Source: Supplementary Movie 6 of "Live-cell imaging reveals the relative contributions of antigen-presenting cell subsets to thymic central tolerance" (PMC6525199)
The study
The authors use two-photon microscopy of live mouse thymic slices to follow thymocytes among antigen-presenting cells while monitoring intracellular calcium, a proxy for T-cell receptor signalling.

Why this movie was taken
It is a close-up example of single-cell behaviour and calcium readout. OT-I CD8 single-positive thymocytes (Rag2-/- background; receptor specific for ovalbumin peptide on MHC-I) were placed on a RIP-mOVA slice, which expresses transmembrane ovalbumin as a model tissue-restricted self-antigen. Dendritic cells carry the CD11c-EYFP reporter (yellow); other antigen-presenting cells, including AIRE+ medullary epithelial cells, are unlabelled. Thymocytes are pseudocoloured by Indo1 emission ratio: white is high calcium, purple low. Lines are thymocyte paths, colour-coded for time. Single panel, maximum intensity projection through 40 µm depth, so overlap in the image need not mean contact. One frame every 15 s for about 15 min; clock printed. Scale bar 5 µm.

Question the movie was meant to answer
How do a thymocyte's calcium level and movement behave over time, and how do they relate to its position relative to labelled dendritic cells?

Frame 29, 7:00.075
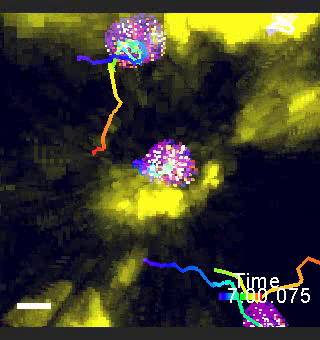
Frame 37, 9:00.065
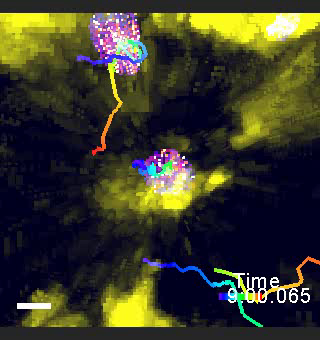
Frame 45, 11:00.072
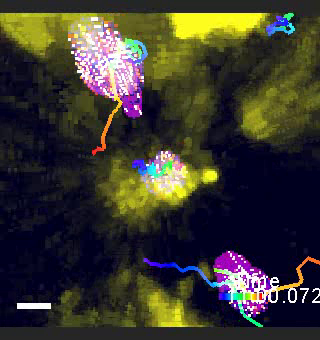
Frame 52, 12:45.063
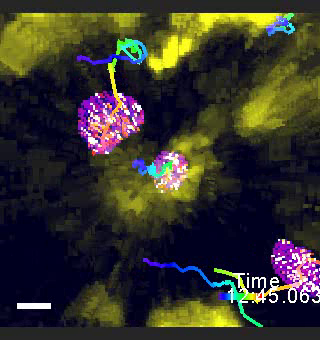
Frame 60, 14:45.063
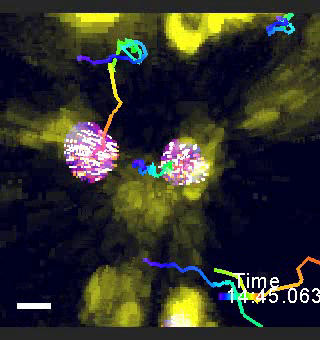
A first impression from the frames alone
Abrupt calcium rise away from bright dendritic cells, seen while the thymocyte still moves fast and before it slows. Seen: at 12:45 this thymocyte has few full-ratio Indo1 pixels. One frame later (13:00) they pack its leading half, with no bright EYFP over it. It keeps advancing until about 13:30, then becomes compact and slow. The EYFP-bright process arrives only near the end. Known: TCR calcium signals can impose a stop, and AIRE+ epithelial cells are unlabelled presenters here. Inference: recognition of ovalbumin on an unlabelled cell, or on the dim fringe of the central dendritic cell, starts the stop. This is the cleanest calcium event in the movie because EYFP mixing cannot create its onset.

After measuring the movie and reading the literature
Calcium-colour jump coincides with a thymocyte slowing
In one immature T cell the calcium colour jumped and stayed modestly higher in the same 15 to 30 seconds in which the cell slowed, but it was already raised and beside a dendritic cell shortly before, so neither a first signal nor its source can be told.

What cannot be tested comes first: the movie gives display colours in projection, not raw Indo1 ratios or depth, so TCR origin and presenter are untested. Everything below concerns one event in one cell.

The upper OT-I thymocyte does change colour abruptly. Pixels at the top of the calcium scale go from 16% of the cell at 12:45 to 36% at 13:00, its largest one-frame change, and mostly stay high. No bright dendritic cell lies over it and green mixing is lowest in that frame, so EYFP does not create the jump.

The low baseline is a one-frame trough. The cell showed 25% white pixels in frames 41-46 and 33% in 47-51, and bright EYFP bordered it until about frame 48. In this movie the later level does not differ from frames 47-51 (p=0.22). Against this reading, the mirrored view of the same cell in Movie 1 does show a higher later level, 58% against 40% (p=0.016, windows chosen afterwards). A modest real elevation is therefore likely; activation from rest is not shown.

Nor is calcium shown to lead. The last large displacement ends in the frame that shows the rise, and the next is slow (9.7 to 3.4 um/min; Movie 1, 11.9 to 2.3). The cell also paused earlier without a rise, and colour barely tracks speed at any lag.

The presenter is open. Dim EYFP meets the outline in projection from frame 52, and EYFP somewhat brighter lies 1.8 um away at 13:00, within the paper's 3 um contact limit, which is three-dimensional. An unlabelled epithelial cell is possible.

Specificity is undecided. Sustained steps alone occur in 12 of 50 tracks with ovalbumin and 8 of 41 without. Adding a one-frame jump gives 8 of 50 against 3 of 41; adding halved speed gives 4 of 50 against 0 of 41 (p=0.12, one slice each). The full signature is thus absent from the control, but too rare to decide. The proxy finds the published activation in Movie 5.

The paper does not plot this cell: Fig. 1i fits the central one. It does report calcium rise with slowing (Fig. 1h), averaged initial activations (Fig. 2c), activation with no visible presenter (Fig. 4a) and DC contact in 0.83 of OT-I initial activations (Supplementary Fig. 5a). An earlier slice study found calcium and stopping together in under 30 s; lymph-node T cells show calcium before pauses without specific antigen. What remains is an ambiguous single example of a known behaviour.

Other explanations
1) Genuine new TCR signal and stop on the central dendritic cell's dim fringe (about 25%). For: Movie 1 gain; dim EYFP touches the outline from frame 52; EYFP >90 lies 1.8 um away, inside the paper's 3 um limit, though that limit is 3D. Paper prior: 0.83 of OT-I initial activations on RIP-mOVA DC-reporter slices contact a DC (Supplementary Fig. 5a). Against: prior elevation; no z-data.
2) Genuine new signal on an unlabelled cell, e.g. AIRE+ epithelium (about 12%). For: no bright EYFP at onset; by that figure roughly one in six such activations lacks a DC contact. Against: presenter unseen; dim EYFP nearby.
3) Noise, rendering or segmentation around stop-and-go migration (about 13%). For: sustained steps alone are as common without ovalbumin (8/41 vs 12/50). Against: matched events 0/41; lasts eight frames; two renderings agree, but these share raw data.
EYFP mixing as cause of onset: rejected; median green of non-white cell pixels is lowest at frame 53 (32) and reaches 103 only at frame 60.

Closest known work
PMC6525199 (source, opened): nearest for this setting; calcium rise with slowing, and activation without a visible APC, are reported; this cell is not described.
PMC3660248 (opened, passages): nearest for timing; thymocytes meeting negative-selecting peptide in slices, aligned to calcium onset, show influx and stopping together within under 30 s. Differs: added peptide, CD4+CD8+ F5 cells.
PMC5747518 (opened, passages): lymph-node T cells; calcium peaks precede the velocity minimum on average without specific antigen. Differs: cell type and organ.
PMC5747524: search opening only, not opened.
Left as new: only this one undescribed cell.

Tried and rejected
Tests the claim needs that cannot be run here: raw two-channel ratio, 3D speed, z-resolved EYFP contact, AIRE reporter, MHC-I block. Run and against a calcium lead: rank correlation of W with speed at lags -4 to +4 frames ranged only -0.18 to 0.03. Run and undecided: ovalbumin vs no-ovalbumin counts, 20 criterion sets, none below p=0.07. Withdrawn from my first draft: that the signature is about as common without ovalbumin; true only for the sustained step alone. First segmentation script crashed, fixed. Field-wide dropout and EYFP mixing at onset rejected. The enlarged outline at frames 41-46 (76-105 um2) is unexplained. Movies 1 and 3 are coarse at this size and their scales differ (Movie 3 speed test is a ratio, so scale-free).

